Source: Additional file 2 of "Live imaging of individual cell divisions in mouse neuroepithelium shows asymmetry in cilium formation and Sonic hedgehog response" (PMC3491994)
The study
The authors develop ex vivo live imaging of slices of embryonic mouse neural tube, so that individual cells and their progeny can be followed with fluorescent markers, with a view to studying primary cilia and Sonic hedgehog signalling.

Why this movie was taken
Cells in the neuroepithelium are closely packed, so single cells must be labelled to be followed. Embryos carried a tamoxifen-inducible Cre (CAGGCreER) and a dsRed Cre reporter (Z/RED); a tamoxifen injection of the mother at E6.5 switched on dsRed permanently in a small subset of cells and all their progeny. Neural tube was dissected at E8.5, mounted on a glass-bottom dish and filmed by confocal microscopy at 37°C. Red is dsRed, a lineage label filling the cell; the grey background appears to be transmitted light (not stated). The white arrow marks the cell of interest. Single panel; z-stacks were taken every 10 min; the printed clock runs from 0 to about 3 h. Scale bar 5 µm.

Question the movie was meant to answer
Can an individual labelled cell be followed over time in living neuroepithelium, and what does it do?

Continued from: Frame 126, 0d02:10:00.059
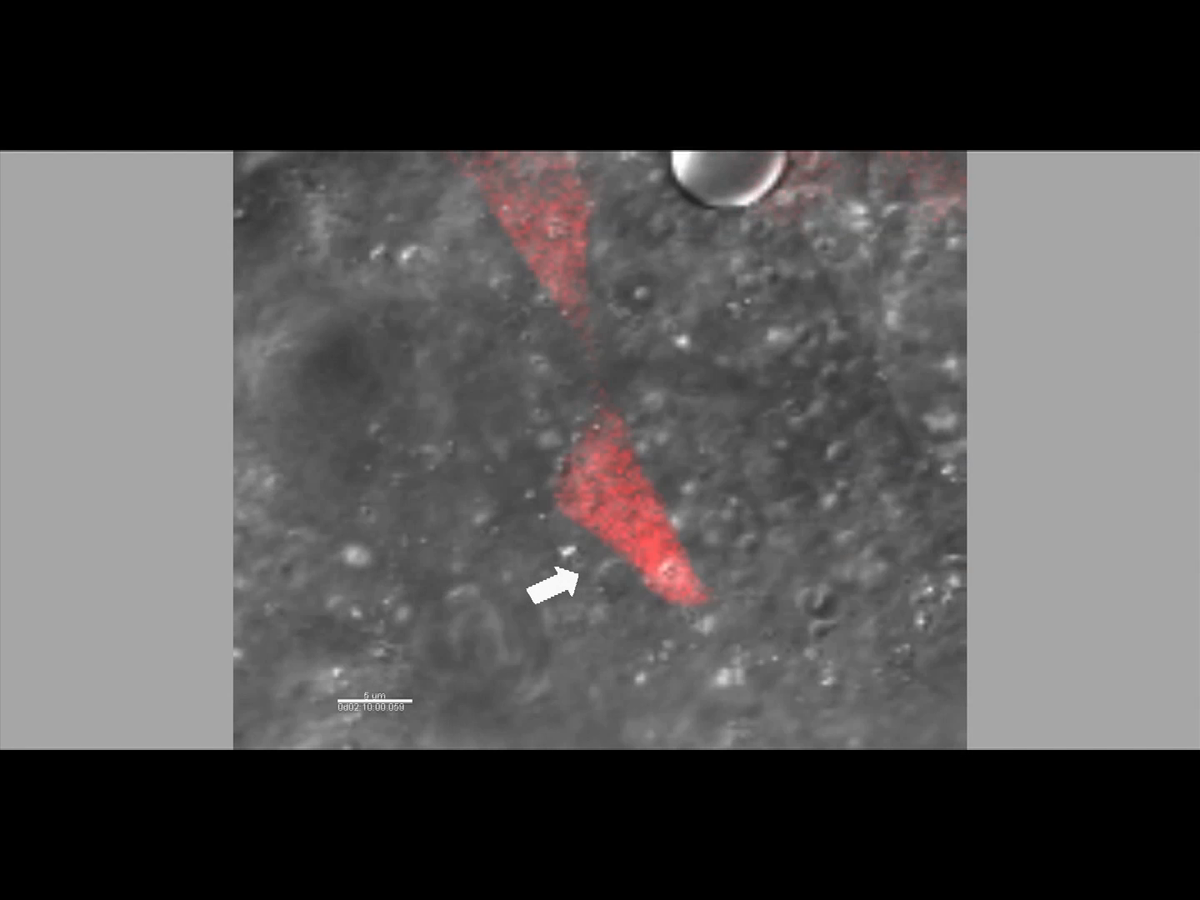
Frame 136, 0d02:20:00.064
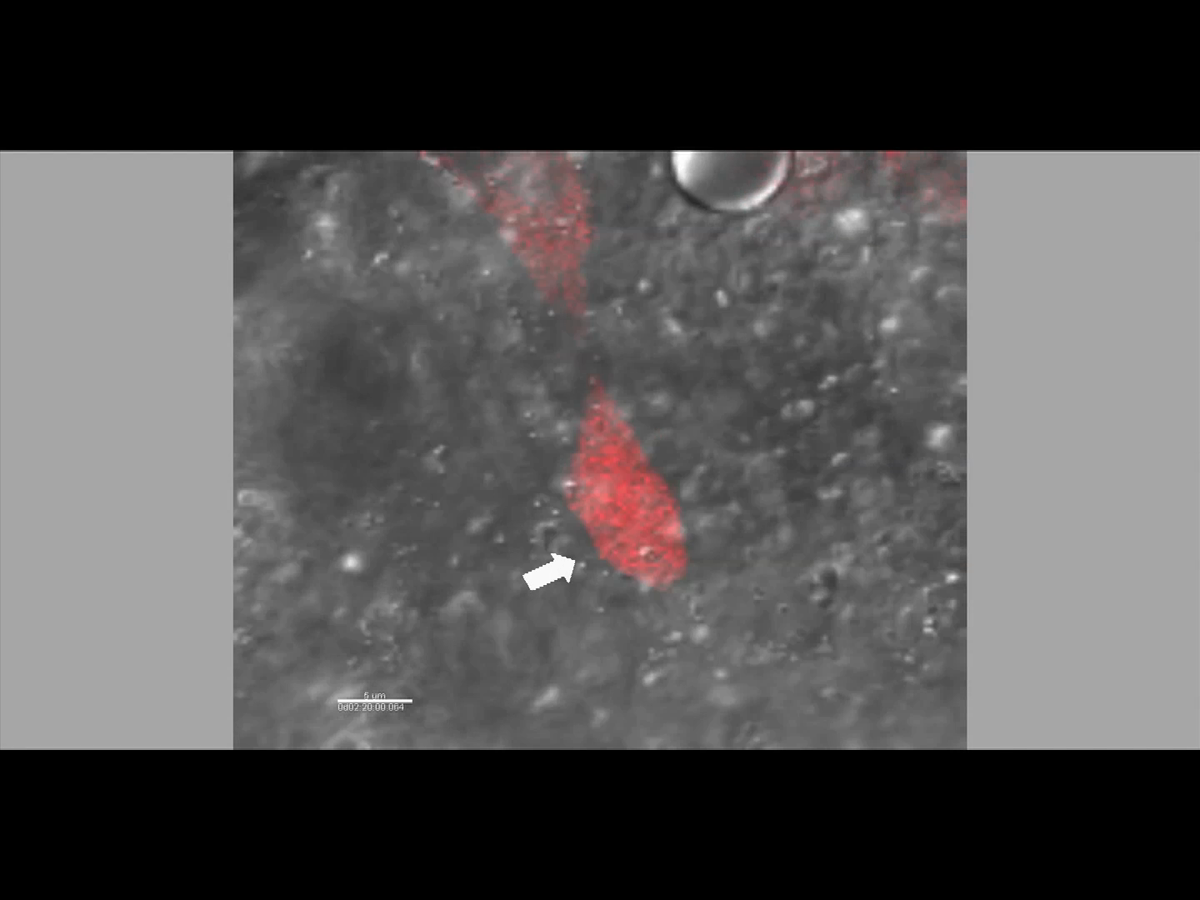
The marked progenitor has gathered its body into a teardrop with a broad, rounded far end. That half has widened from about 3.5 to 5 µm and lost its narrow tip, while the other end still tapers toward the neighbour. The maximum width is now about 6–7 µm and the length still about 15 µm, so this is not a mitotic sphere. A nucleus moving into the far half, or early cortical rounding before division, could produce this shape, and the previous note's dismissal of rounding may have been premature.

The ring-like vesicle is still visible and has moved about 1.5–2 µm with the retreating far end, whereas the droplet and the neighbour's tip barely moved. Whole-tissue drift therefore cannot explain the change, though a deeper or shallower cut through a tilted cell could: the neighbour has faded and the tissue texture differs.

The gap between the cells now lacks detectable dsRed over about 3.5 µm, which again weakens the case for a bridge. Further shortening at the next time point would favour rounding.

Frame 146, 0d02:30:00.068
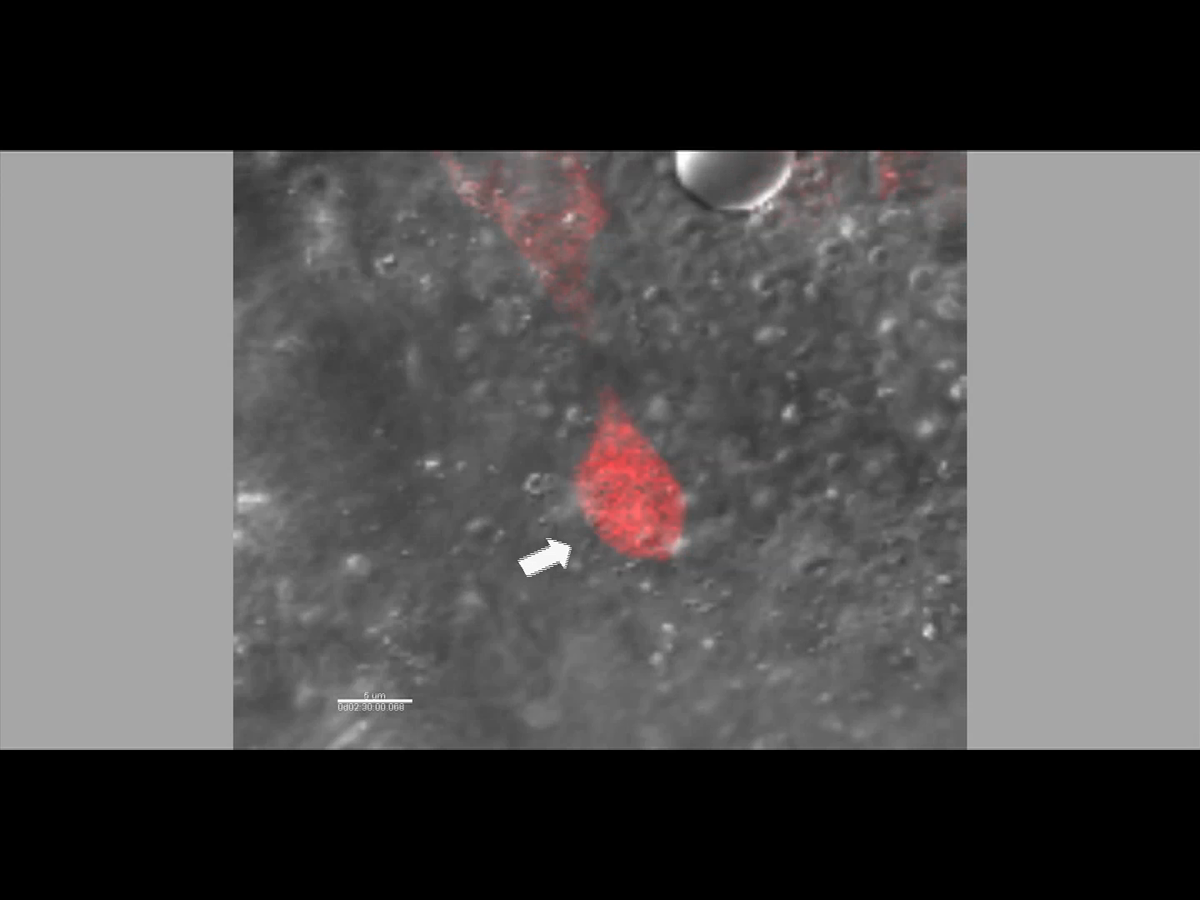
The marked progenitor is still shortening and rounding, the result the last note said would favour preparation for division. Its visible length has fallen from about 15 to 12 µm while its width holds near 7 µm, leaving a plump body about 10 µm long with a short taper toward the labelled neighbour. Most of the change comes from the far end, which has drawn in by nearly 2 µm while the surrounding tissue hardly moved, so drift does not explain it.

Cells entering mitosis typically round up as cortical actomyosin tension and internal pressure rise, and that is probably starting here. Which end is apical is open. Some neural progenitors, such as radial glia, keep a basal process through mitosis, which would make the taper basal; human neuroepithelial cells instead pull the basal process in as they round up (PMC5290330), which would make the withdrawing far end basal. No lumen is visible to decide. The tissue texture has changed again, so a different cut through a tilted cell could contribute. The cell is not yet a sphere, and dsRed shows neither chromosomes nor a cleavage furrow.

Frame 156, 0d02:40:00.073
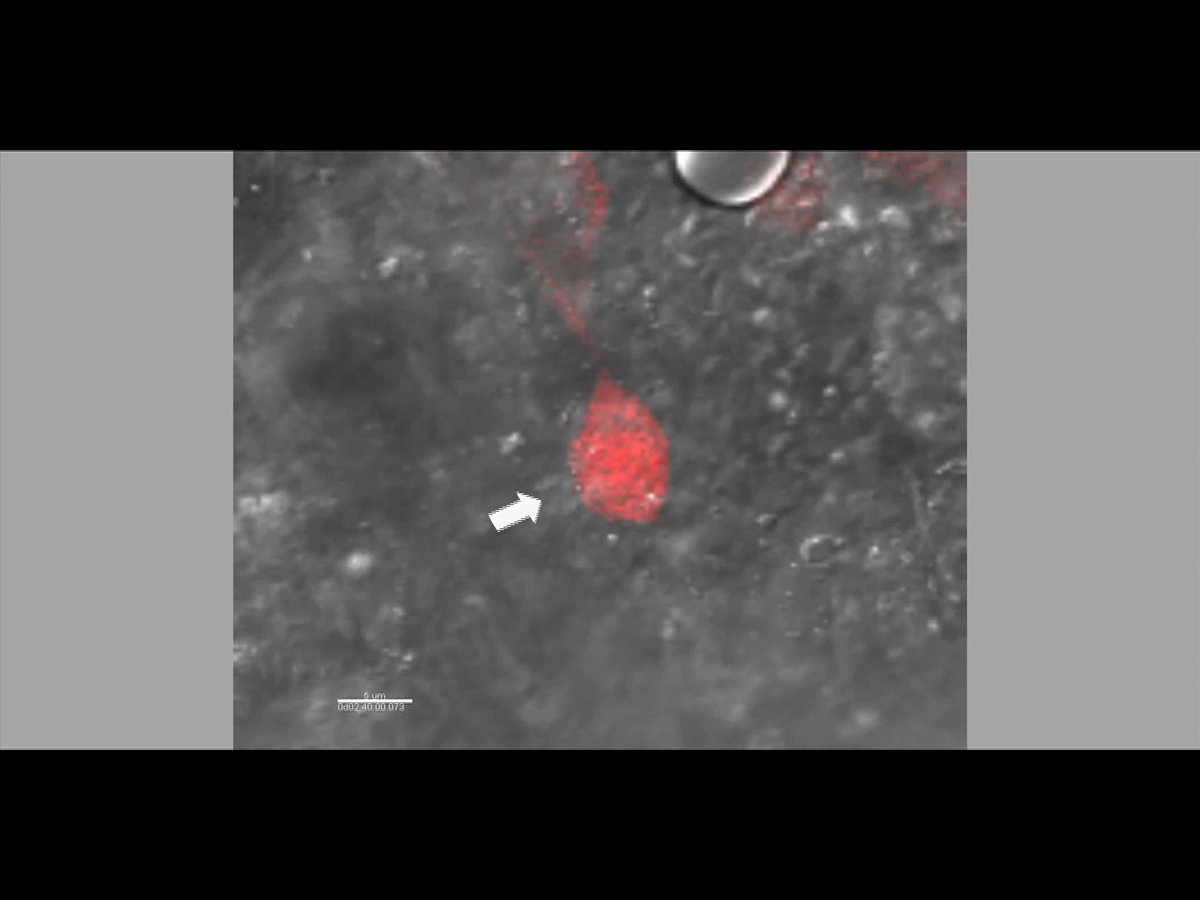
The marked progenitor has rounded further, strengthening the case for mitotic entry. Visible length has fallen from about 12 to 10 µm with the width steady near 7 µm, leaving an egg-shaped body with a short taper. The visible area has shrunk by about a tenth, whereas a cell rounding at constant volume should widen as it shortens; it may have thickened in depth, or a different cut may contribute. dsRed is brightest at the body's centre, with no dim nucleus, which would fit a rounded cell whose nuclear envelope has broken down but does not prove it.

The far end drew in about 2.5 µm toward the labelled neighbour, carrying the refractile vesicle with it, while the tissue hardly moved. An end anchored at the lumen would not be expected to withdraw like this. Withdrawal is what a basal process does in human neuroepithelial cells before they divide (PMC5290330), so the far end may be basal, though no landmark confirms it.

The neighbour has thinned into dim strands, one of which nearly meets the marked cell's taper, with faint dsRed across the former gap. This revives contact between processes, or one cell's long process linking the bodies, but continuity is unresolved. No cleavage furrow or second daughter is visible.

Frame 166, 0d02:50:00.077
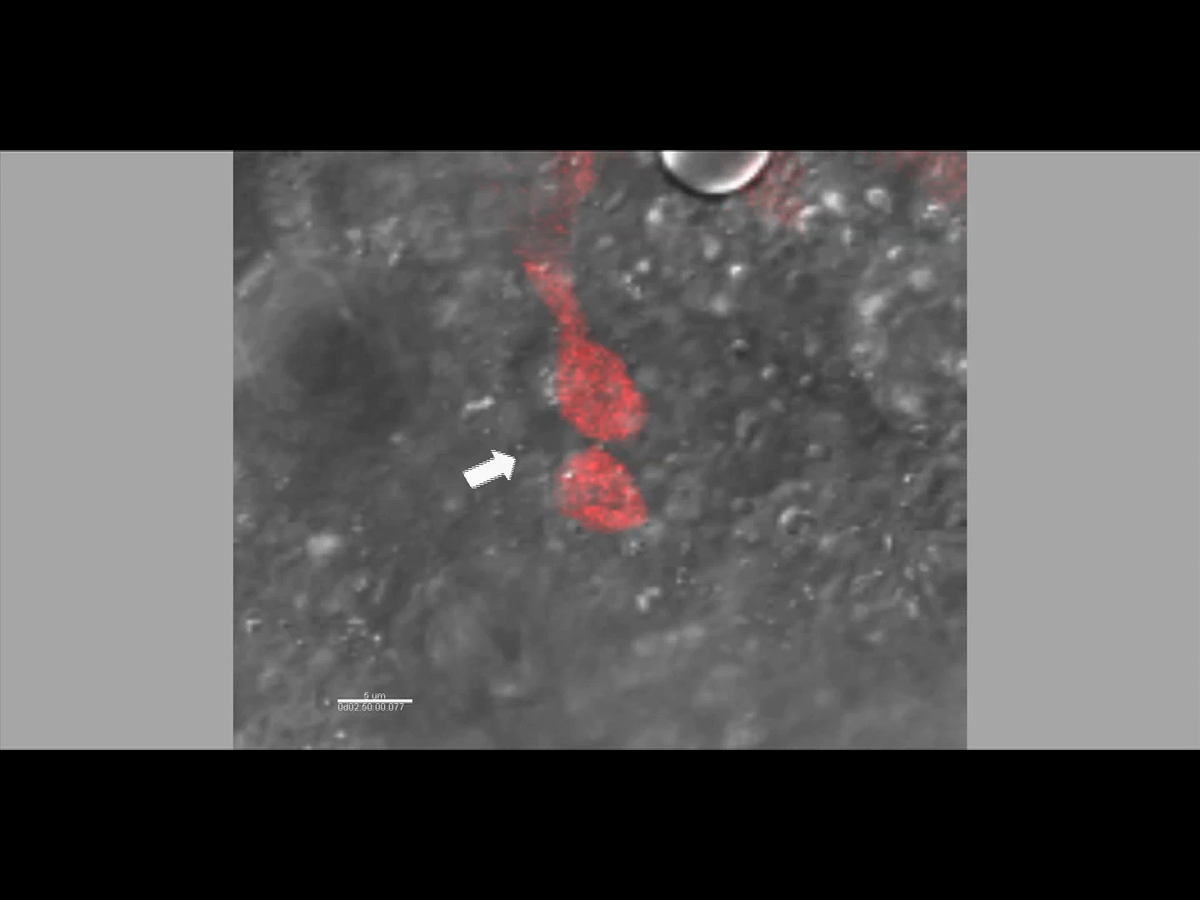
The marked progenitor has divided: two dsRed-filled bodies now occupy its place, each nearly 6 µm wide and roughly 7 µm long. Their combined volume and summed dsRed roughly match the single body ten minutes ago, which fits one cell split in two better than an unrelated labelled cell entering view. So the rounding since about 2 h 20 min was very probably mitotic. Each body is now dimmer at its centre than near its edge, the reverse of the mother, as expected if a chromatin mass or re-forming nucleus excludes dsRed. Anaphase and furrowing fell between time points; a contractile actomyosin ring presumably drove the cleavage. The gap is under 1 µm, with a faint dsRed speck that could be a residual bridge, so abscission may be incomplete.

The daughter nearer the neighbour now runs without a break into the strand I assigned to that neighbour. That strand was dim and about 0.5 µm thick ten minutes ago and is now bright and about 2 µm thick. It could be the mother's process kept by one daughter and refilled with cytoplasm, a process regrown after cleavage, as human neuroepithelial daughters do (PMC5290330), or an overlapping neighbour brought into view. The daughters are stacked close to the rounded mother's long axis, but without a visible lumen, neither the division's apicobasal orientation nor daughter fate can be inferred.

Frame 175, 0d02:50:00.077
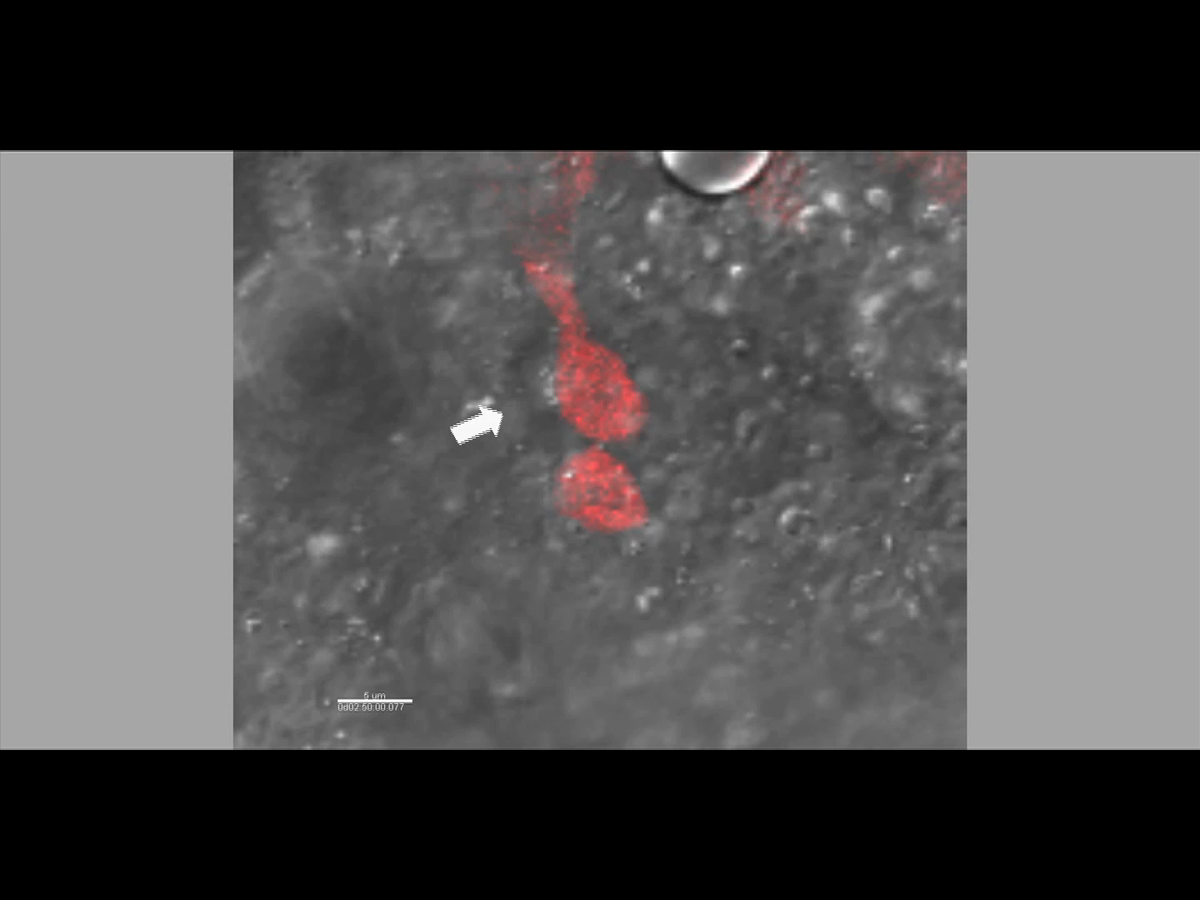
The two presumed daughters have not changed, because no biological time has passed: the clock still reads 2 h 50 min, and their dsRed outlines, the sub-micrometre gap and the surrounding tissue are the same. Both bodies remain compact, one still continuous in dsRed with the strand toward the former neighbour and the other with no visible process. Nothing new bears on whether abscission is complete or whether the strand truly belongs to the dividing cell.

Only the authors' arrow has moved, from the level of the gap to beside the daughter that carries the strand. It has glided during other pauses too, in step with the drifting cell, so the shift says nothing about which daughter matters. A later time point could test the division: daughters that stay separate and begin to elongate would support it, whereas a rejoined single body would suggest that the gap came from an oblique cut through one cell.

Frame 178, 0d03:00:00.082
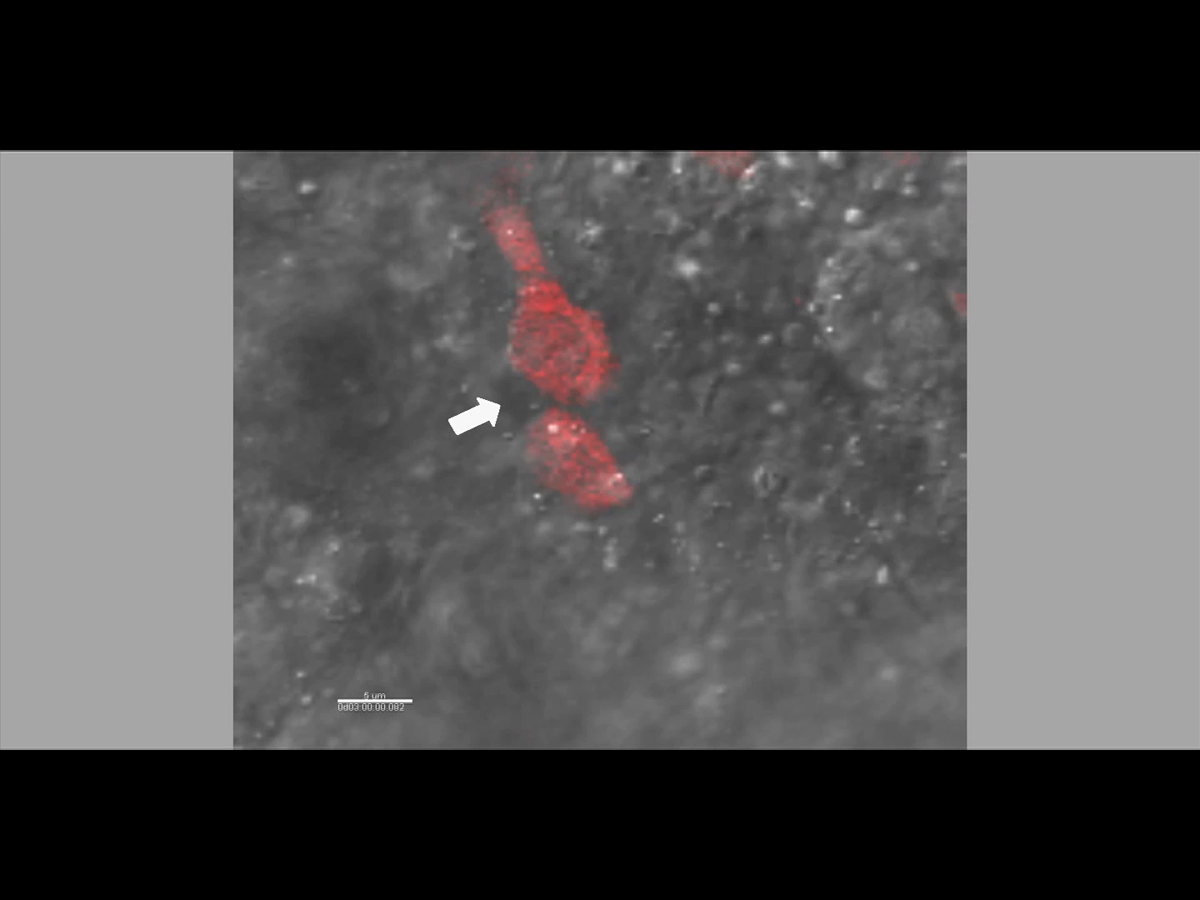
The two daughters have stayed separate and started to elongate, which supports a real division over an oblique cut through one cell. The daughter without a visible process has stretched from nearly 7 to 8 µm and slimmed from about 5.5 to just under 5 µm, while its sister is now about 8 µm long and more than 6 µm wide. They are probably relaxing the rounded mitotic cortex as they return to interphase.

The larger daughter now shows a dimmer oval about 5 µm across inside a brighter dsRed rim, large enough for a re-formed nucleus that partly excludes dsRed, and its sister is also dimmer in the middle. A different optical section could contribute, but both had begun to dim centrally ten minutes ago. The speck between the daughters is no longer distinct; their bridge may have been cut or left the plane.

The strand remains continuous with the larger daughter and is slightly thicker, so it has lasted two time points as part of that cell. Thickening fits either an inherited process refilling or a process regrowing, and overlap with the neighbour is not fully excluded. The daughters moved about 2.5–4 µm, but the surrounding tissue shifted by a similar amount, so this is mostly drift. One labelled cell was thus followed through probable division, with daughter fates unknown.

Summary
Neuroepithelial progenitors form the wall of the neural tube as tightly packed columns. In other work, their nuclei move with the cell cycle, and the cells round up to divide, usually at the lumen. Sparse Cre recombination fills a few of these cells with dsRed, which their progeny inherit.

From 0 to about 2 h 10 min, the marked progenitor stayed elongated and interphase-like, mostly 14–21 µm in visible length. Its width, brightness and fine processes varied, probably largely because the section through a tilted cell changed, so nuclear migration was not shown. By 2 h 20 min it had become a teardrop, then shortened to about 12 µm at 2 h 30 min and 10 µm at 2 h 40 min, consistent with mitotic rounding. At 2 h 50 min two dsRed-filled bodies had replaced it. They remained separate and began elongating by 3 h, one continuous with a long strand. Cortical actomyosin and a contractile ring probably drove rounding and cleavage, but neither was labelled.

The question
Yes for following a cell: the marked cell stays traceable for 3 h, despite drift and changing depth (0, 40 min, 1 h 30 min, 2 h 20 min, 3 h). What it does is answered fairly clearly in outline. It remains elongated, rounds up and very probably divides, as shown by the sequence from 2 h 20 min to 3 h. Division is inferred from rounding, roughly conserved volume and dsRed, two persisting bodies, and dimmer centres in both daughters that fit re-forming nuclei. Chromosomes and furrow were not seen, and cleavage fell between time points. The movie does not answer whether its nucleus migrated, whether abscission finished or what the daughters become. It carries no information about cilia or hedgehog signalling.

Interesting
1. One daughter is continuous with a dsRed strand at 2 h 50 min and 3 h, while the other has no visible process. The strand was a dim thread at 2 h 40 min and about 2 µm thick ten minutes later. The mother's process may be inherited by one daughter and refilled, or the daughter may be growing one, as human neuroepithelial daughters do after division (PMC5290330). Confidence that the strand belongs to the daughter is moderate, because it could be an overlapping neighbour. Multicolour membrane labelling with full z-reconstruction would test this.

2. The daughters lie end to end, about 10° from the rounded mother's long axis and 20–35° from her interphase axis. If that axis is apicobasal, cleavage was closer to parallel with the lumen, whereas in human neuroepithelium 36 of 38 divisions were cut perpendicular to it, leaving daughters side by side (PMC5290330). The arrangement is clear, but its meaning is uncertain. Apical ZO-1, a centrosome marker and H2B-GFP could define the division angle.

3. Between 2 h 10 and 2 h 40 min the end away from the neighbour drew in by several micrometres, carrying a vesicle, while the tissue hardly moved, and division followed within about 40 min of the withdrawal's start. Human neuroepithelial cells retract their basal process before division, on average 37 min before cytokinesis (PMC5290330), so this end may be basal. A thin attachment leaving the plane could look similar. Confidence in the withdrawal is moderate and in its being basal low. Imaging membrane, junction and basal lamina markers with faster z-stacks, with and without myosin inhibition, could separate these.

